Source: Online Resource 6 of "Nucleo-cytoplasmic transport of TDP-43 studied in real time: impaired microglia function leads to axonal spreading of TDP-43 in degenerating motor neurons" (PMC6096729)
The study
The authors express fluorescently tagged human TDP-43, a protein linked to ALS and frontotemporal lobar degeneration, in single spinal motor neurons of living zebrafish larvae (3–5 days old). They injure one chosen neuron with a 405 nm (UV) laser and follow it by confocal microscopy, with microglia present or depleted by a PU.1 morpholino.

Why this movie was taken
To follow the tagged protein in an injured neuron at high time resolution, using an 8 kHz resonance scanner. Green is eGFP-tagged wild-type human TDP-43; magenta is mTagBFP, which fills the cytoplasm; both are driven by the mnx1 promoter. The opening 'Pre-UV' view shows both colours, with the cell body and nucleus outlined and labelled; the 'Post-UV' view at the end shows green only. Single panel. The printed clock ends at 61:30, apparently min:s. Scale bar 2 µm. The text cites this movie among the microglia-depleted experiments, but the caption does not state the treatment.

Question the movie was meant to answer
Does the distribution of tagged TDP-43 in the neuron change after UV injury, and if so where and how fast?

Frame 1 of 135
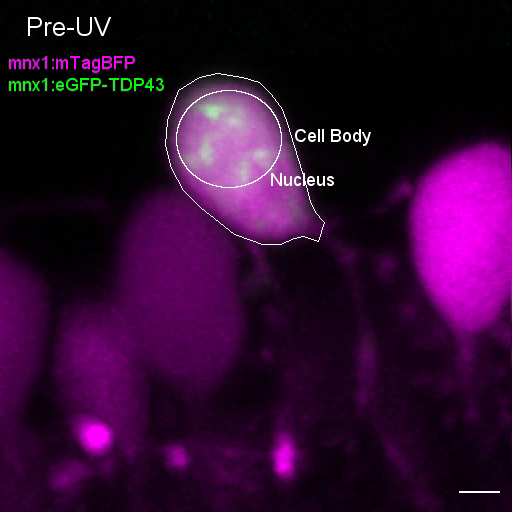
The outlined spinal motor neuron is still intact, and it holds most of its tagged TDP-43 in the nucleus. TDP-43 is an RNA-binding protein that regulates splicing and RNA stability. It shuttles between nucleus and cytoplasm, but import through the nuclear pores normally keeps it mostly nuclear, whereas in ALS it is often depleted there and aggregates in the cytoplasm.

Here eGFP-TDP-43 is enriched in several irregular nuclear patches over a weaker diffuse pool. The cytoplasm is not empty: its even signal, as displayed, is about 40% of the nuclear average, perhaps because the protein is overexpressed. The patches probably mark RNA-rich domains where TDP-43 binds, although overexpression could exaggerate them too. mTagBFP, with no comparable patches, fills the soma and shows its shape: the nucleus sits at the rounded end, and the cytoplasm tapers toward the pole where a neurite appears to leave, probably the axon. Neighbouring mnx1-driven cells carry mTagBFP at varied levels but no obvious eGFP-TDP-43, so they show that expression is mosaic and let one neuron be followed against a dark background.

The UV laser will next injure this neuron, testing whether TDP-43 stays bound in the nucleus, leaks or is exported into the cytoplasm, or is lost. This smooth, compact soma with its nuclear-dominant TDP-43 is the baseline for that comparison.

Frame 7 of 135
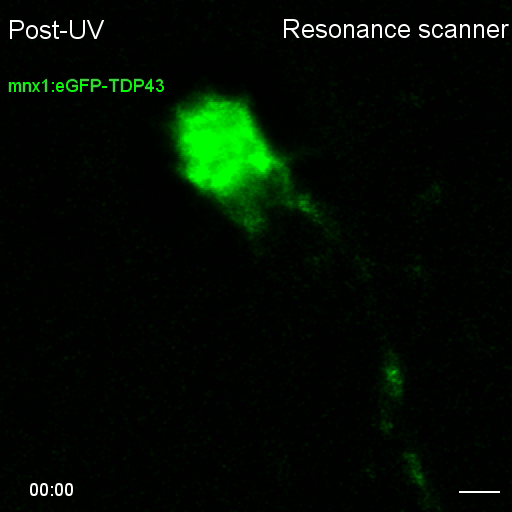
At the start of the post-UV recording, the injured motor neuron still keeps most of its TDP-43 in the nucleus, so the UV hit has not caused immediate wholesale release. eGFP-TDP-43 is much stronger there than in the tapering cytoplasm, and the nuclear pool remains uneven. Its higher apparent brightness is not evidence of new protein, because the scanner and display have changed.

The soma has lost its smooth teardrop outline: the nuclear region looks angular, and the cytoplasm narrows into two prongs around a dark notch. This could be early shrinkage or cytoskeletal disruption from the injury, but a different focal plane could also produce it. A smaller cytoplasmic pool of TDP-43 extends into the axon in patches. The brightest distal patch roughly matches a widening already present before UV, so it need not be injury-induced beading. Whether TDP-43 leaves the nucleus must be judged from here on, within this recording.

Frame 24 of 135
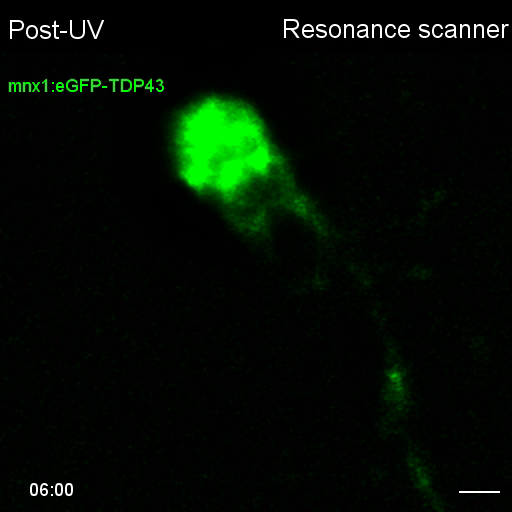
Six minutes after the recording began, the injured motor neuron is still retaining TDP-43 in its nucleus. The nuclear pool stays far stronger than the cytoplasmic one, and the cytoplasm shows no sustained filling. A sudden rupture of the nuclear envelope should have let unbound protein spill out within seconds to minutes, so the nuclear barrier is probably still largely working, helped by TDP-43 binding to RNA. The nuclear signal is near saturation, however, so a slow leak could go unseen.

Within the nucleus, TDP-43 gradually resolves into lobes separated by a weaker gap near the cytoplasmic side, while the angular outline becomes rounder. This may reflect chromatin or RNA-domain rearrangement and mild swelling, though a small focal shift could do the same. The rounding weakens the earlier suggestion of progressive shrinkage.

The axonal patches hardly move, which fits TDP-43 in fixed widenings better than travelling granules, and the axon shows no clear new beading or break.

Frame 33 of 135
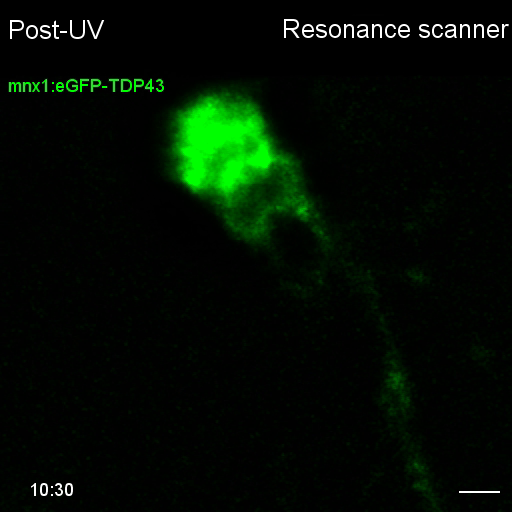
The injured motor neuron now appears to be shifting TDP-43 slowly from nucleus to cytoplasm. From about 7:00 the cytoplasm on the axonal side gains steadily, by some 35–40% up to 10:30, while the brightest part of the nucleus dims slightly and its internal gaps widen. A faint TDP-43 fringe also builds up just outside the nucleus at the rounded end from about 8:00. Bleaching could dim the nucleus but not brighten the cytoplasm; a focal shift could do both. The gradual course favours slow leakage over nuclear rupture; in cultured cells TDP-43 leaves the nucleus mainly by passive diffusion [PMC5935693], so passive exit outpacing weakened import would suffice. Most TDP-43 remains nuclear, probably the fraction held in RNA complexes. How much the nucleus has lost is hidden by saturation.

The broader shoulder beside the nucleus suggests mild soma swelling, perhaps as injured membranes and pumps lose control of ions and water. The tissue has meanwhile drifted until the rounded end lies at the edge of the imaged field, so any TDP-43 further out would be missed.

TDP-43 now partly rims the dark space at the axonal pole, so the earlier "two prongs" are better read as cytoplasm around a rounded, TDP-43-free space, possibly a vacuole or a neighbouring structure. The brightest axonal patch stays in place but softens, while faint signal along the proximal axon becomes more continuous, arguing against a break there.

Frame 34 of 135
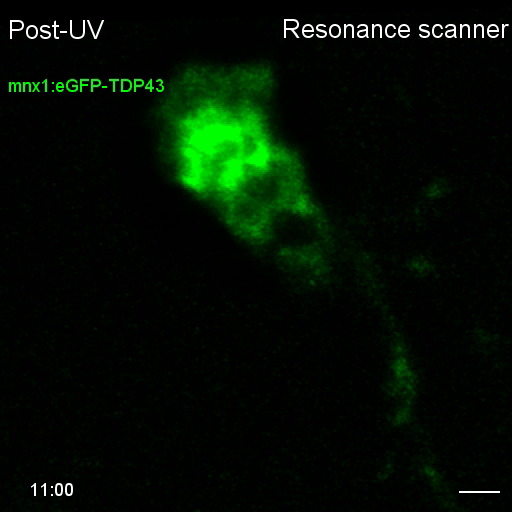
The injured motor neuron now has a large diffuse TDP-43 pool outside its nucleus, but how abruptly it formed cannot be read from this 30-second step alone. A broad cap of TDP-43 lies around the soma's rounded end, the nuclear margin beneath it is dimmer, and the cytoplasm on the axonal side surrounds the dark space. Between these two frames, however, the view was repositioned by nearly 3 µm, uncovering a region that had drifted out of the field, and the focal plane probably changed too: faint processes beside the axon nearly triple in signal and the far lip of the dark space appears at once.

The cap is still a real extranuclear pool. The narrow strip just outside the nucleus that was visible in both frames jumps about fivefold, after a slow build-up since about 8:00. The axonal-side cytoplasm, in view throughout, makes a smaller step of about a sixth on top of its earlier steady rise. So release may have quickened, as would happen if the nuclear envelope or its pores became leakier, but a refocus onto a deeper part of an already filling cell could produce much of the jump.

The brightest nuclear lobes keep their pattern, probably because that TDP-43 is bound to RNA or other nuclear partners while the mobile fraction escapes. The cap is probably swollen cytoplasm or a bleb. The main axonal patch gains no matching TDP-43, so the release is so far confined to the soma.

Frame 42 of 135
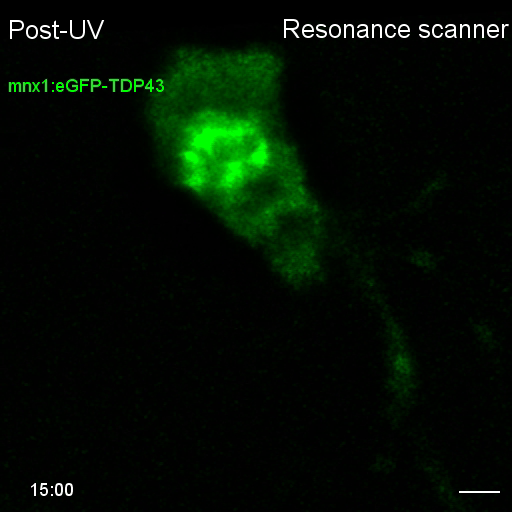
The injured neuron keeps losing TDP-43 from its nucleus, steadily and with the view unchanged, which is the clearest evidence so far of real release. Over four minutes the broad nuclear pool falls by nearly a fifth and thins into a ring of discrete lobes around a dimmer centre. The cap and the axonal-side cytoplasm barely gain in brightness, but the soma's TDP-43-filled area grows by about a quarter, so released protein is probably spreading into an enlarging cytoplasm at nearly constant concentration. Bleaching may add to the nuclear dimming but cannot enlarge the filled area. The likeliest reading is that mobile TDP-43 equilibrates through a leaky envelope or pores, and the remaining lobes, which stay in place, release their protein slowly as it unbinds from RNA or chromatin.

The cap extends about 0.8 µm further outward, supporting continued swelling of the soma. The dark space at the axonal pole also partly fills, so a stable, sealed vacuole is less likely; its boundary may be failing, or swollen cytoplasm may be moving into the focal plane.

Cytoplasmic TDP-43 remains diffuse, with no clear aggregates. The main axonal patch stays put and weakens somewhat, so there is still no sign of released protein spreading down the axon.

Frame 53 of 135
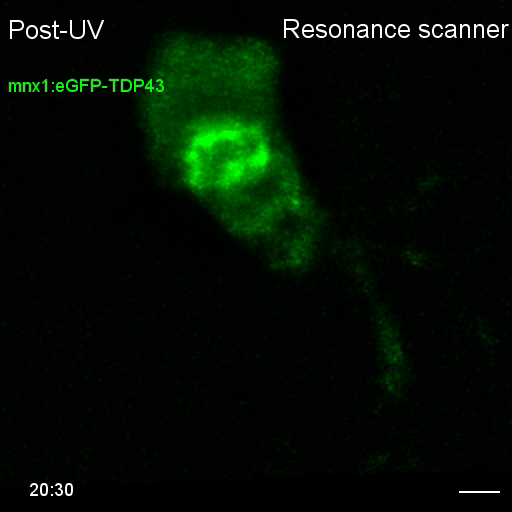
The injured motor neuron finishes its main phase of nuclear TDP-43 loss here and reaches a near-steady split. The nuclear pool keeps falling until about 16:30 and then holds level to 20:30, with cap and cytoplasm level too. The nuclear lobes keep their positions within a slightly tighter ring around a dimmer centre. That ring is probably TDP-43 held in large RNA or chromatin complexes, which in cultured cells are too big to leave passively [PMC10931518], while the freely mobile pool has largely escaped. In the authors' companion movie of an uninjured neuron, such bright nuclear accumulations wander within minutes, so their stillness here may itself reflect injury.

The cap pushes out by a further 0.6 µm and its area grows by about a quarter without dimming, so swelling continues and there is no sign that TDP-43 is leaking from the cell. The axonal pole draws back by just under 1 µm, although a change of plane could contribute.

Two TDP-43-poor spaces persist there, weakening my earlier suggestion that a vacuole boundary was failing; organelles or vacuoles remain possible. Small brighter spots appear beside them by 19:30 and remain at 20:30, perhaps early clustering or crowded cytoplasm, but too faint to call aggregates. The axonal patch dims, still without receiving released protein.

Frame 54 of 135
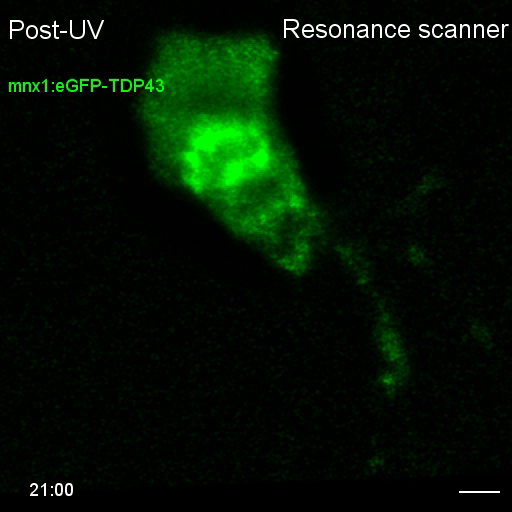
The injured motor neuron has not measurably moved or made TDP-43 in this half minute. The cap, axonal-side cytoplasm and axonal signals rise together by roughly 1.4-fold or more, and the nuclear lobes brighten toward saturation. Transfer between compartments would make one gain as another loses, and new synthesis of eGFP-TDP-43 could not act so fast. The empty tissue around the cell becomes brighter and noisier at the same moment, so the cause is a change in detector gain or illumination rather than mainly a refocus. The axonal gain is therefore not evidence that released protein has arrived there, and brightness before and after this point cannot be compared directly.

What survives the change is informative. TDP-43 still divides into a strong nuclear ring of lobes, probably a bound fraction, and a weaker, mostly diffuse cytoplasmic pool. The TDP-43-poor spaces at the axonal pole also persist, favouring real organelles or vacuoles, while the cytoplasm beside them looks slightly granular, without clear aggregates.

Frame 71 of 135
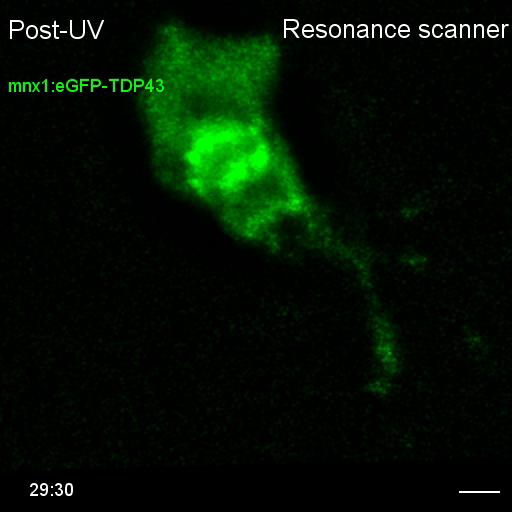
The injured motor neuron has nearly stopped redistributing TDP-43 but is reshaping its axonal pole. Over 8.5 minutes the nuclear lobes largely keep their positions and the cap stays diffuse, so the mobile pool has probably approached equilibrium while a bound fraction stays in the nucleus. The cap's outer edge becomes more concave, with one corner edging outward, so swelling has slowed and may be shaped by neighbouring tissue.

At the axonal pole, the TDP-43-poor space rounds up within a cytoplasmic rim by about 24:00. The rim's far side then thins, and the soma's tip draws back about 1 µm. A rounded, vacuole-like compartment fits, though a neighbouring structure indenting the cell remains possible.

From about 25:30, faint TDP-43 signal links soma and axon almost continuously, arguing against a break there. The distal patch does not brighten, so refocusing or a shifted axon base explains this as well as TDP-43 entry. The earlier granular spots have not grown into aggregates, weakening the idea of early clustering.

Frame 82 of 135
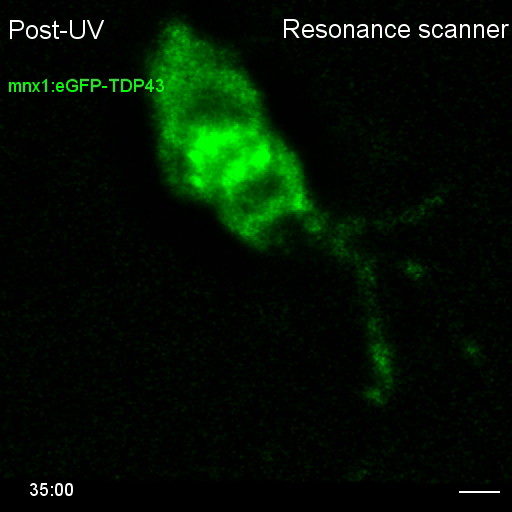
The injured motor neuron's cap of released TDP-43 has stopped swelling and begun to shrink. From about 31:00–31:30, the outer corner nearer the axonal side withdraws by 1.5 to 2 µm while the opposite corner stays, leaving a single taper by 35:00. The corner moves relative to the nuclear lobes, and keeps retreating over several minutes, so the cell is changing shape rather than drifting. Water loss or cortical contraction could drive this, as could pressure from a neighbour; a focal change near 31:30 may exaggerate its start. The cap does not clearly dim, so there is no sign that its TDP-43 leaks out of the cell.

TDP-43-poor spaces flanking the lobes become better defined, both toward the cap and toward the axon. They may be swelling organelles or vacuoles, or emptied parts of the nucleus. The bound nuclear fraction persists, and no cytoplasmic aggregate forms.

Faint TDP-43 signal now joins one formerly isolated patch to the axon base, so that patch probably belongs to a side branch of this neuron. The branch nearly triples in signal within one 30-second interval at 31:30, and the main axonal patch gains by roughly a third over the next minute, while the soma brightens only slightly. Thin processes coming into focus explain so sudden a gain better than TDP-43 arriving along them.

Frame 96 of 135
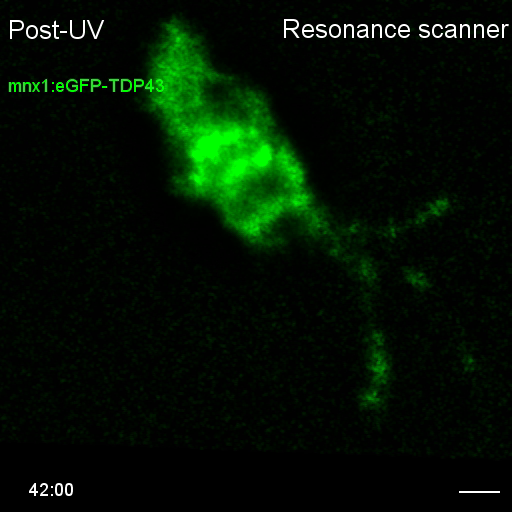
The injured motor neuron's cap is now contracting unevenly, with no sign of the cell returning TDP-43 to its nucleus. Between 36:00 and 37:30 the cap's axonal-side shoulder indents into a notch beside a TDP-43-poor space, and the opposite flank then draws in by roughly 0.7 µm, leaving a blunt projection on a narrower base. The shoulder had been retreating steadily until 36:30. Its last step, at 37:00, coincides with a repositioned view in which the side branch suddenly brightens, so a new focal plane may sharpen the notch, but the notched shape then persists to 42:00. Cortical contraction, water loss or collapse of a bleb could do this, as could a neighbouring cell pressing in; unlabelled neighbours would be invisible here.

The projection keeps its diffuse TDP-43, so loss through a large membrane rupture is unlikely. The nuclear lobes persist, supporting a bound fraction, and no cytoplasmic aggregate forms.

The axon's proximal stretch looks patchier at 42:00 but was linked at 41:00, so this is not yet evidence of fragmentation. The side branch brightens at 42:00 together with the empty background, so that gain reflects imaging rather than TDP-43 entry.

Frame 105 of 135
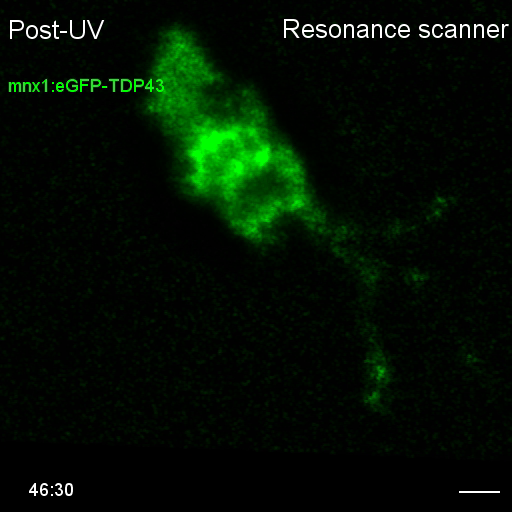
The injured motor neuron has largely settled: TDP-43 is split between a nuclear remnant and a diffuse cytoplasmic pool, with little net exchange visible over these 4.5 minutes. The nuclear lobes keep their arrangement but lose brightness, and the lobe closest to the axonal-side TDP-43-poor space thins into smaller patches. Bound protein may still be unbinding and escaping, but the cap, axon and side branch dim as well, with no compartment gaining. Bleaching or slight defocus therefore explains most of the loss, though slow leakage from the cell or degradation cannot be excluded.

The cap's contraction has slowed. Its blunt projection persists, with its tip only slightly shorter, so the earlier collapse has not run on into detachment or rapid disintegration of the soma. No cytoplasmic aggregate appears.

Faint TDP-43 again links the soma to the axon and to the side branch around 43:30–45:00, so the patchiness at 42:00 was probably weak signal rather than fragmentation.

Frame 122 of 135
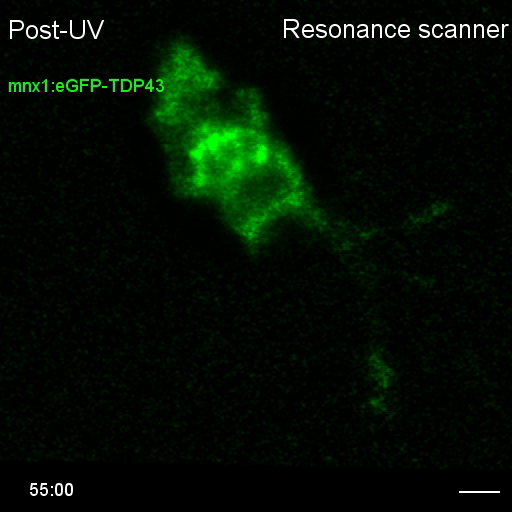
The injured motor neuron holds its TDP-43 split while the whole cell dims, and TDP-43-poor spaces on both sides of the nuclear remnant persist. Over 8.5 minutes the bright lobes keep their order but thin into a narrow arc of small clumps, with dimmer cytoplasm exposed along one flank. The axonal-side cytoplasm fades at least as much as the remnant, so this is no evidence of further transfer out of the nucleus; bleaching or defocus would suffice, though slow unbinding, nuclear condensation or loss from the cell cannot be excluded.

The axonal-side space becomes smoother and more sharply rimmed, which fits a swelling vacuole or organelle. The cap-side space changes differently: its thin outer wall fades, and by 55:00 it looks like an open notch. It may therefore be an infolding of the cell surface rather than a vacuole, though the edge fluctuates from frame to frame. The cap's tip also withdraws by about 0.6 µm, so contraction continues.

After 50:30 the axon stretch before the distal patch fades almost to background, while the side branch stays visible. Taken over several frames, a thin link still runs along that stretch, so it has probably dimmed or left focus rather than broken. Cytoplasmic TDP-43 still forms no aggregates.

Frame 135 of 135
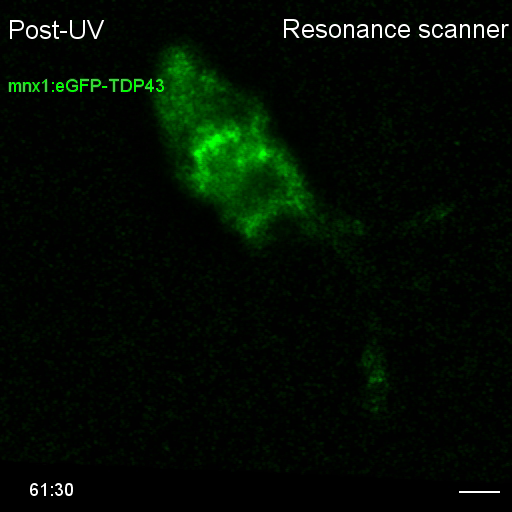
By the end of the hour the injured motor neuron has spread its TDP-43 through the soma, and only a thin arc of clumps, probably bound protein, stands out at the old nuclear site. The arc keeps its arrangement but dims along with the cap, the axonal patch and the side branch, so bleaching or defocus accounts for much of this last loss.

The soma becomes smoother again. From 58:30 a thin TDP-43-containing wall closes over the cap-side notch, and by 61:30 diffuse signal fills much of the space behind it, while the axonal-side space shrinks and its rim blurs. My infolding reading is therefore weaker: a thin-walled compartment seen at changing depth fits as well. Cytoplasm refilling these spaces or a final focal shift could explain the smoothing.

The proximal axon keeps fading, but a faint continuous trace still joins the soma to the distal patch, so there is no sign of breakage. Over the hour TDP-43 shifted from nucleus to cytoplasm, beginning near 7:00 and mostly between 10:30 and 16:30, without visible aggregates or clear spread down the axon.

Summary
TDP-43 is an RNA-binding protein that shuttles between nucleus and cytoplasm, but import and binding into RNA complexes normally keep it mostly nuclear. Before UV, this motor neuron held it in patches in the nucleus, with a weaker pool in the cytoplasm. Nuclear dominance persisted for the first 7 minutes after recording resumed. From 7:00 to 10:30 the cytoplasm beside the nucleus brightened by some 35–40%, suggesting slow leakage. At 11:00 a diffuse cap of TDP-43 was seen at the rounded end of the soma and the nuclear pool was weaker, but the view was repositioned and probably refocused just then, so the size of this jump is uncertain. The nuclear pool then fell steadily until about 16:30 as the TDP-43-filled soma enlarged, leaving a ring of lobes, probably bound protein. The cap expanded until about 26:00, then contracted unevenly, most clearly from about 31:30, while TDP-43-poor spaces formed and changed around the nuclear remnant. By 61:30 a dim nuclear arc remained within diffuse cytoplasmic signal. Bleaching and focus changes probably caused much of the late dimming.

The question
Yes: after UV, TDP-43 shifts from the nucleus into the cytoplasm of the soma, over roughly ten minutes. The shift begins gradually (frames 26–33, 7:00–10:30), may quicken at 11:00 (frame 34), and continues to about 16:30 (frame 45), after which the split is nearly steady. Only about a quarter of the visible nuclear fall comes in the 30-second step at frame 34; most follows it, with the view unchanged until about 15:30. No visible aggregates form, and no clear wave of TDP-43 enters the axon. The movie answers where, and the time scale, for this one neuron, but cause and mechanism only partly. It has no uninjured control of its own; in the authors' companion movie of an uninjured neuron, TDP-43 stays mostly nuclear for over three hours by its printed clock. Two companion movies of other UV-injured neurons also show the soma filling with TDP-43 and expanding, after a longer delay. Without mTagBFP after UV, the nuclear boundary and cell shape are inferred. Early saturation, repositioned views (such as frames 34 and 86) and brightness steps (frames 54 and 96) prevent measuring the fraction moved. The treatment is unstated, so microglial effects cannot be judged.

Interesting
1. The neuron keeps its nuclear TDP-43 for several minutes, then loses much of it within about ten. A progressive failure of the nuclear envelope, its pores or import could do this, perhaps from swelling or calcium overload. I am confident of the shift, unsure whether it includes an abrupt step, because the view changed at that moment. Imaging the whole volume with an inert nuclear fluorescent protein, a lamin marker and a calcium reporter would test it.

2. Nuclear lobes keep their arrangement for about 50 minutes after the mobile pool escapes, whereas accumulations in the uninjured companion neuron rearrange within minutes. They may be TDP-43 locked onto RNA or chromatin in a nucleus that has lost its normal motion. I am fairly confident that they persist and hold still, moderately of binding. Photobleaching recovery, and RNA-binding-deficient TDP-43, would test it.

3. The cap swells, then contracts unevenly as TDP-43-poor spaces appear beside the nuclear remnant. The cap may be a bleb, and the spaces vacuoles or swollen organelles, as in some necrotic cells; neighbours pressing in, or changes of focal plane, could mimic both. I am unsure. Three-dimensional imaging with membrane, ER and mitochondrial markers, plus a membrane-integrity dye, would distinguish these.

